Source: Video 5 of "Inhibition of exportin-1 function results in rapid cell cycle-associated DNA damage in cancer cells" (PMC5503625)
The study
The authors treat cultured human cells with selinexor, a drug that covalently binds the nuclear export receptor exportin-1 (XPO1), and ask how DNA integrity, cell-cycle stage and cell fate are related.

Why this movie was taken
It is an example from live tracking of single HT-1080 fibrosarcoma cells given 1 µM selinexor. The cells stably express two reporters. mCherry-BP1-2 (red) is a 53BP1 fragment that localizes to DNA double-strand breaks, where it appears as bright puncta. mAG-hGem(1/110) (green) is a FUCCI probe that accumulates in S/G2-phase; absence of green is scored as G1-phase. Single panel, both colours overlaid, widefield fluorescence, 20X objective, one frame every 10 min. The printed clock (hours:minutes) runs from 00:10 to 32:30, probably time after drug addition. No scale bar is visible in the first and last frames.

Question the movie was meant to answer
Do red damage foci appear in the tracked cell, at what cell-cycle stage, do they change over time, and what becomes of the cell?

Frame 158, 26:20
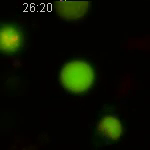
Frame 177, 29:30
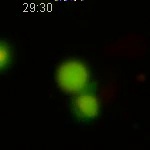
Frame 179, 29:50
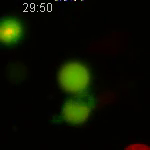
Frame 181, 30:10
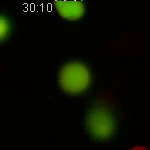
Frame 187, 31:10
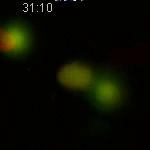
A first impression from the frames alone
Two-speed geminin loss during the mitotic hold: a slow leak for four hours, then a fast drop. Frames: the overlay of the round cell shifts steadily from geminin-dominated toward the 53BP1 reporter from about 26:30. The notes put the loss at nearly a fifth by 29:20 and about 30% by 30:10, with 53BP1 total steady. After 30:40 the loss is several times faster. Geminin-positive neighbours do not show the same fall. Known: slow cyclin B1 proteolysis can leak through an active checkpoint and lead to slippage. Inference: the geminin fragment could report the same APC/C leak, so this two-reporter line may contain a readout of checkpoint strength in single cells. Reduced synthesis in mitosis is the main rival explanation.

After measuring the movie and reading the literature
Geminin reporter seeps away before a delayed division
One selinexor-treated cancer cell that stayed rounded in mitosis for about seven hours lost its green geminin-based reporter slowly, then ever faster, and lost most of it in the last hour and a half before dividing; why it leaked slowly was not tested.

The cause of this decline could not be tested: the movie has no proteasome or APC/C block, no cyclin B, no view of chromosome alignment and no bleaching control. What follows is one cell.

That cell enters mitosis at about 24:20, when its nuclear reporters spread through the rounded body, and divides at 31:20. The same group reports average mitoses of 1 h untreated and 2 h in selinexor, so this is a long delay.

Measured with an aperture turned away from a passing neighbour, green is steady for two hours, then 14% down by about 29:20, 28% by 30:10 and 57% by 31:10, while red stays within about 10%, apart from a brief drop near 30:00. The first reader's numbers hold. The slow phase survives nine aperture choices: 6-8% per hour in the green-to-red ratio, 2-5% in green alone. 'Two-speed' is too tidy: models with two or three breaks fit better, so the loss accelerates.

Several measurements blur it. Red creeps upward, so the ratio declines even before green does. Red and a neighbour's ratio both dip around 30:00-31:30, suggesting focus effects on the late rates. The two green neighbours show no lasting fall, but one is mostly outside the frame and its red-green balance drifts.

Video 4 offers the only other measurable delayed division, about 3.7 h. It repeats the final collapse in its last half hour, so that part is seen in 2 of 2 cells and fits ordinary geminin destruction before anaphase. Whether it also leaks slowly is unclear: whole-cell apertures give little or no loss, smaller ones give up to 7.5% per hour. I therefore do not use it to rule out bleaching.

Residual APC/C activity during the delay is the leading inference, about even odds. Fading synthesis against basal turnover is a serious rival. Nothing here supports a checkpoint-strength readout.

The source paper does not report the decline; Figures 5 and 7 and the video legends treat geminin as a phase marker and division as a fate. The idea is in print: PMC7098889 shows the FUCCI APC/C reporter falling through mitotic arrest and a proteasome inhibitor stopping it, and PMC3772928 shows slow cyclin B loss during misalignment delay. Against a general leak, the source group describes Taxol- or kinesin-5-inhibitor-arrested HT-1080 cells as keeping their green. What is left is one unpoisoned, selinexor-treated example ending in division.

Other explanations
1. Reduced mitotic synthesis against slow basal turnover or bleaching (~30%). For: expected in a stressed, long mitosis. Against: green total was flat for the first 2 h of the same hold, so synthesis would have to fade late. Not tested.
2. mAG bleaching alone (~10%). Against: loss accelerates at a fixed 10-min interval; the two neighbours end without net green loss, though they may resynthesise. Video 4 whole-cell green is flat (-0.03 to +0.02/h) but smaller apertures are not, so this is weakened, not excluded.
3. Focus, shape or display processing as sole cause of the slow part (~10%). Against: 9 of 9 apertures agree, edge widths steady. For: red dip at 29:50-30:20, neighbour ratio dip at 30:50-31:30, unknown gamma.
4. Rising red (synthesis or maturation): explains part of the early ratio change, not the fall in green itself.
5. Green bleed-through into red: small, since red is 0.97 when green is 0.43.

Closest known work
Nearest, PMC7098889 (opened, passages): FUCCI APC/C reporter progressively decreases in nocodazole arrest, inhibited by MG132, read as partial APC/C activation. Same idea and reporter type; differs in spindle poison and slippage, with a causal test this movie lacks.
PMC3772928 (opened, passages): slow cyclin B degradation in U2OS metaphase delayed by misaligned chromosomes, and in nocodazole/taxol, with synthesis separated from degradation. Differs in substrate and cells.
PMC4585873 (opened, passages), same group: HT-1080 mitosis averages 2 h in selinexor against 1 h untreated; geminin said to be degraded upon anaphase; K5I/Taxol-arrested cells keep green. No slow loss reported.
PMC2946930 (abstract only): sustained checkpoint needs new cyclin B1 synthesis; supports the synthesis rival.
Left as new: one selinexor-treated cell, no spindle poison, showing the decline before a real division.

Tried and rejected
Threshold-mask totals: mask shrinks as green fades and merges with the neighbour. Pre-rounding baseline: green clipped. One-break model of G/R: worse than two or three. Video 4 as a clean flat control: dropped after the aperture test. Its core G/R had already shown -0.053±0.017/h over 19:20-21:40. RPE1: one mitosis viewed, about 30 min (frames 39-42), not quantifiable. Video 3 opened as a fifth movie; its tracked cell stays red in the sampled frames. Repeated frames: none found.

